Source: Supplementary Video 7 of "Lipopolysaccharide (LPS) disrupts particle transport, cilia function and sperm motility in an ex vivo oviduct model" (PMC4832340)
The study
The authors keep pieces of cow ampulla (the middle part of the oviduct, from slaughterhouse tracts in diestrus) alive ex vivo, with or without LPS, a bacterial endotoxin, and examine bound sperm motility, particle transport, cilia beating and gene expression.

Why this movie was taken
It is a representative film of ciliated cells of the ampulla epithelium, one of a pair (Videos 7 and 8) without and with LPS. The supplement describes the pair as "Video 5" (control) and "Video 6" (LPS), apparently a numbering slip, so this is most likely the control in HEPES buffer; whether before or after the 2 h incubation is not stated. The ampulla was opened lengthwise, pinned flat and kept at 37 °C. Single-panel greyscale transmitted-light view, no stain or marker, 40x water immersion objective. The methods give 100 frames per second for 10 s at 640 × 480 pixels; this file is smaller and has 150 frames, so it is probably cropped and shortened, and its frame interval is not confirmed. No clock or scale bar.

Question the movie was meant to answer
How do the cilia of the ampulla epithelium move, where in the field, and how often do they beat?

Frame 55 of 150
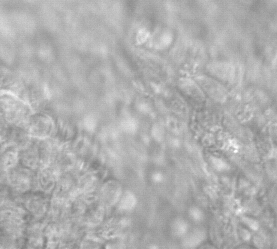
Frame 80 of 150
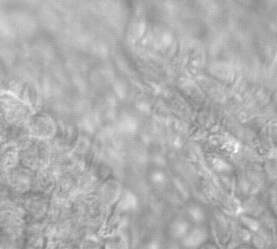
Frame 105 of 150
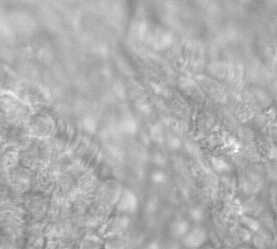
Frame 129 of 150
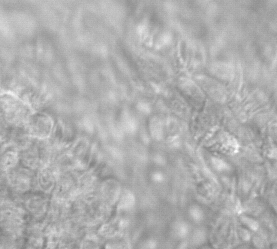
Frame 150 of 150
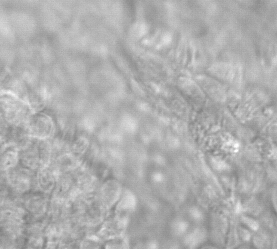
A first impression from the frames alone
The dense tuft reorganises in two steps at a nearly constant rate: its pattern tilts first and weakens later. In the kymograph, steep dark bars recur about every six frames in the upper half of the tuft until about frame 88-90. From about frame 92 to 120 those bars fade and the bands become shallower and more drawn out in time. Clear loss of contrast follows only from about frame 125. The notes date the change to about frame 125, so it may start some 30 frames earlier. Nearly constant rate with a shallower slope and then lower contrast suggests changing phase lag between cilia, or a turning beat plane, rather than dynein running down, which would be expected to slow the beat. This is inference; axonemal mechanics is background knowledge. A gradual dephasing of one cell's cilia within about a second would be an unusual thing to catch.

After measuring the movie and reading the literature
One strip of a ciliary tuft loses rhythm
In one film of cow oviduct tissue, a narrow strip of one beating tuft gradually loses its regular pattern while the strip beside it keeps going; the tuft does not reorganise as a whole, and the cause could not be shown.

Three needed tests are missing or went against a mechanism. Cell borders and single cilia are not resolved, so a turning beat plane cannot be tested. The 10 s original is not available, so recovery or cycling cannot be tested. And a direct test for two superposed rhythms in the failing strip found no gain from adding the left-hand rhythm taken at x 193 (0.333 against 0.346), and only 0.007-0.017 from one almost touching the strip. The cause is therefore open.

What is seen is narrower than first described. The tuft is still and no frames repeat. On the sampled line, a beat pattern learned early predicts unseen frames well to about frame 90 (0.73-0.77), less well to 120 (0.52-0.54) and poorly afterwards (0.21), while contrast falls only late. So the order, pattern first and strength later, holds there.

It does not hold for the tuft. Of 10 columns with a clear early pattern, 4 lost much of it; 4 adjacent ones dipped at frame 90; only 2 or 3 did both. At x 206 nothing changed. Two of the losing columns, x 219 and 225, lie well away from the line. There is no step at 90 either: the vertical phase gradient drifts from before frame 45, and the larger horizontal one steepens from about 60 to 100 and then relaxes. Nor is the rate constant: the local period goes from 6.0 to 6.4 frames around frame 90.

The tuft carries a lasting gradient of beat period, about 5.9 frames on the left to 6.4-6.6 on the right. Gradual dephasing along it is my leading reading, at about 50%. Ordinary change in overlapping, blurred cilia is close behind. Period contrasts by row are not uniform, and the clearest late phase parting falls near the filter edge.

How unusual is it? The gradient change is common: 20% of 142 tiles reach it, and 9 of 39 windows in Video 8. The total loss is rarer: about 4 of 39 clear tiles in this film, none of 18 in Video 8 and none of 32 with time reversed; the place was picked because it looked odd.

The source paper reports mean beat frequency only. The nearest paper opened describes zebrafish ciliary kymographs that are not stable over time, with frequency patches; Volvox slips are related but not shown here. What is left as new is one bovine oviduct instance, of low priority.

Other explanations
(a) Ordinary change in overlapping, out-of-focus cilia seen through one line, with no organised dephasing: about 33%. For: gradient change this large is common, the loss is scattered (4 of 10 columns), the two-rhythm test failed. Against: losses as large as the target's were 0 of 32 in the time-reversed film and 0 of 18 in Video 8. (b) Coarse sampling (about six frames per beat): contributes to bar shape; sole cause about 4%, because a fixed pattern on the measured phase does not reproduce late frames. (c) Turning beat plane or changed waveform: about 11%; not testable, no single cilium resolved. (d) Drift, focus, splice: about 2%. (e) Dynein run-down: not testable; the local period does lengthen by about 5%, so it is not excluded by a constant rate.

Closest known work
Nearest: PMC9940908 (passages opened), zebrafish nose. Same: kymographs of transmitted-light films show metachronal activity that is not stable over time, with a warning about subjective reading; frequency patches; wavelength variable in space and time. Differs: zebrafish; wave direction fairly stable. Left as new: only that a similar instability is seen in one bovine oviduct tuft. PMC4528573 (passages opened): Volvox; phase defects where groups with biased frequencies slip by a full cycle. Differs: alga, and such a slip was not shown here. PMC8827335 (passages opened): bovine and other airways, disordered wave field, correlation lost within about a wavelength; averaged, not one tuft. PMC3973360 and PMC6097603: abstract openings only.

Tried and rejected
Two-rhythm sum at x 200: no gain with left phase from x 193, slight gain from x 196; earlier claim of cancellation between two groups withdrawn. Claim that the loss is confined to x 195-203 withdrawn (x 219, 225). Phase-slip census: 88-97% of windows positive, unreliable at low amplitude, not used. Principal-mode phase at x 186-195: half the power, not used. Sampling alone: rejected. Synthetic control: constant wave plus white noise at most 0.03 rad/px, built-in ramp 0.26-0.28; it does not mimic overlapping cilia. Not possible: the 10 s original, cell borders, single cilia.

